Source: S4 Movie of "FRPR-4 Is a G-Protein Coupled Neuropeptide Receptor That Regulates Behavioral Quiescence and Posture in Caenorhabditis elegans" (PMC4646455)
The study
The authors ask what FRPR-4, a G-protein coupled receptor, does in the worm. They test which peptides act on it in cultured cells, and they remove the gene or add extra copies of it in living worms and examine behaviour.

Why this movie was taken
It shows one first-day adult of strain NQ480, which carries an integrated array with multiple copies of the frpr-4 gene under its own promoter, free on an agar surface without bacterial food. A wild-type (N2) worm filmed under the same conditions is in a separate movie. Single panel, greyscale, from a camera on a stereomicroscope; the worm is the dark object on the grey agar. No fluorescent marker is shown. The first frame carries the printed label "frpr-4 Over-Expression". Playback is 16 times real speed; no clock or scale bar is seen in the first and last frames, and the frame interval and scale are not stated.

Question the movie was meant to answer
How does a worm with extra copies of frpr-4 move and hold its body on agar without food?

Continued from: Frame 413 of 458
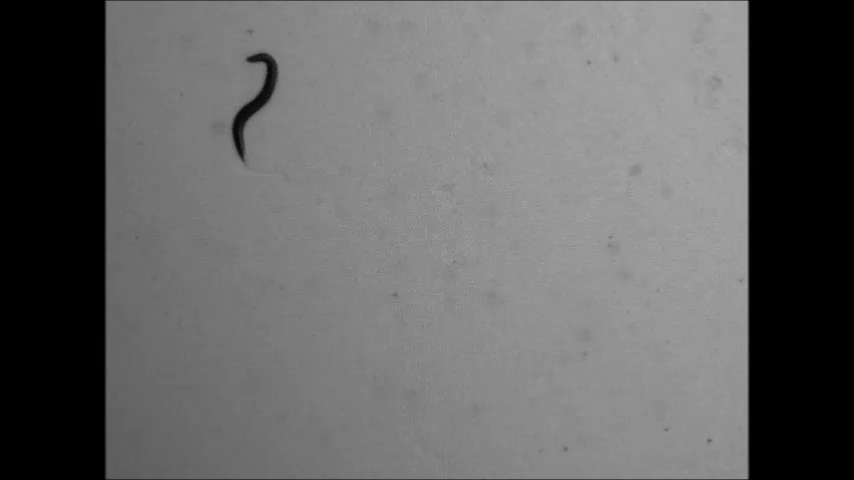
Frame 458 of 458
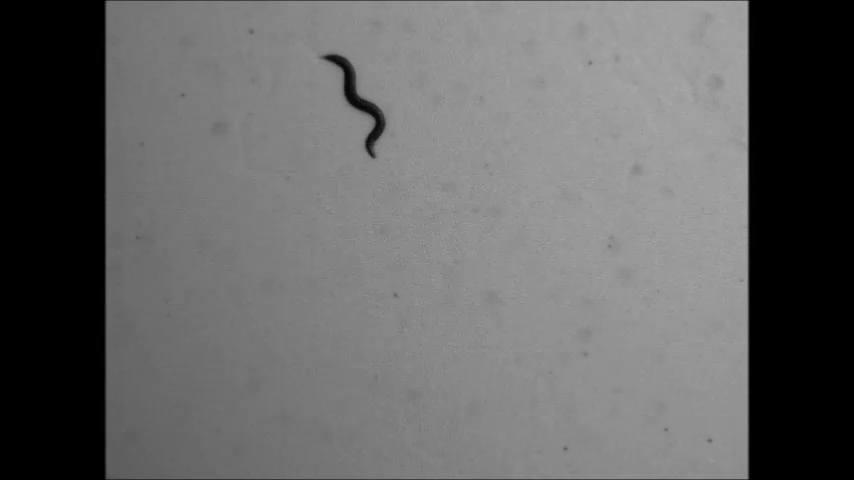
The worm unwound the hook and kept crawling forward, almost reversing its heading without closing another coil. The head swung to the opposite side and made a deep bend that passed back along the trunk. After a brief counter-bend at the head, a second strong bend on that same side followed, so two unequal cycles turned the animal round. With the specks still, the tail advances about a body length in net terms. The head then hooks the other way, but that hook also relaxes, and the worm ends in a regular, moderately deep wave with no visible reversal.

Stronger contraction on one side of head and neck, with alternation intact, probably steered this turn. Over the whole movie, the worm retains rhythm, thrust and reversal, but its bends are deep most of the time: even outside the closed coils, the deepest bend turns the body by a median of about 147 degrees. Some bends close into coils or an omega turn. This fits excess FRPR-4 signalling raising bend depth throughout the wave, most visibly at the head and neck, but one worm cannot establish the cause.

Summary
The worm crawls by alternately contracting dorsal and ventral body-wall muscle and passing each bend from head to tail. Motor neurons drive the bends, and command interneurons probably set direction. Times are frame numbers because no clock is shown.

From frames 1 to 43 the worm crawled forward with deep bends and head hooks that unwound into the travelling wave. It slowed, reversed for about a body length (frames 49 to 73), and then turned into a coil, which it crawled out of by frame 107. It reversed again from frame 148 to about 189, over about two body lengths. During this reversal the tail closed a ring across the neck near frame 165, and at its end the head turned into a third coil, which it left by frame 214. Hooks then resolved into ordinary waves until an omega turn between frames 308 and 325, with no sustained reversal before it, changed its heading.

Afterwards no coil closed. Deep head bends steered it, and it ended in a regular, moderate wave at frame 458. Forward progress nearly stopped for a few frames near 44 to 48, 304 to 312, 372 to 378 and 403 to 408, but the travelling wave returned each time.

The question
The worm moves actively without food, mostly forward with two long reversals, but it holds its body in exaggerated bends, some of which close into rings. Outside the closed coils, the deepest bend in each frame turns the body by a median of about 147 degrees. The same measure gives about 93 degrees in the companion wild-type movie, and exceeds 150 degrees in about 45% of frames here against 3% there. The worm is neither paralysed nor constantly overcontracted, because frames 107 and 458 show shallower, well-coordinated waves.

The wild-type worm also closed one turn after a reversal, so a coil alone is not abnormal; the everyday depth of the wave is the clearer difference. In the companion worm with extra frpr-4 but no flp-13, the median falls to about 88 degrees, which points to FLP-13 peptides acting with the extra receptor. Each condition measured is a single animal, so more worms are needed.

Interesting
1. Both head-driven coils formed as a reversal ended, and all three rings bent to the same body side; the omega turn without a reversal closed on the opposite side. In other work, deep turns are strongly ventrally biased (PMC5030097). FRPR-4 may deepen the ordinary reversal-and-turn program rather than trigger turns. Confidence is moderate for the order of events and low for the cause. Test: score reversals and turns in many worms with the vulva marking ventral, then silence AVA, SMD or RIV.

2. The two coils stayed closed for about 30 frames each, and in both the head came out, drew back and came out again. The wild-type loop stayed closed for fewer than ten frames, although this assumes the two files share a frame rate. Excess FRPR-4 may slow the release of a deep bend. Confidence is low to moderate. Test: measure coil duration at a known frame rate in many worms of both genotypes.

3. In the companion movie with frpr-4 overexpressed in DVA, the median deepest bend is about 178 degrees. DVA releases NLP-12, and overexpressing NLP-12 deepens bends and causes bouts of coiling (PMC4148232). FRPR-4 might act in DVA to raise NLP-12 output. Confidence is low, because nothing here reports DVA activity. Test: remove nlp-12 or DVA in the frpr-4 strain and measure bend depth and coiling.

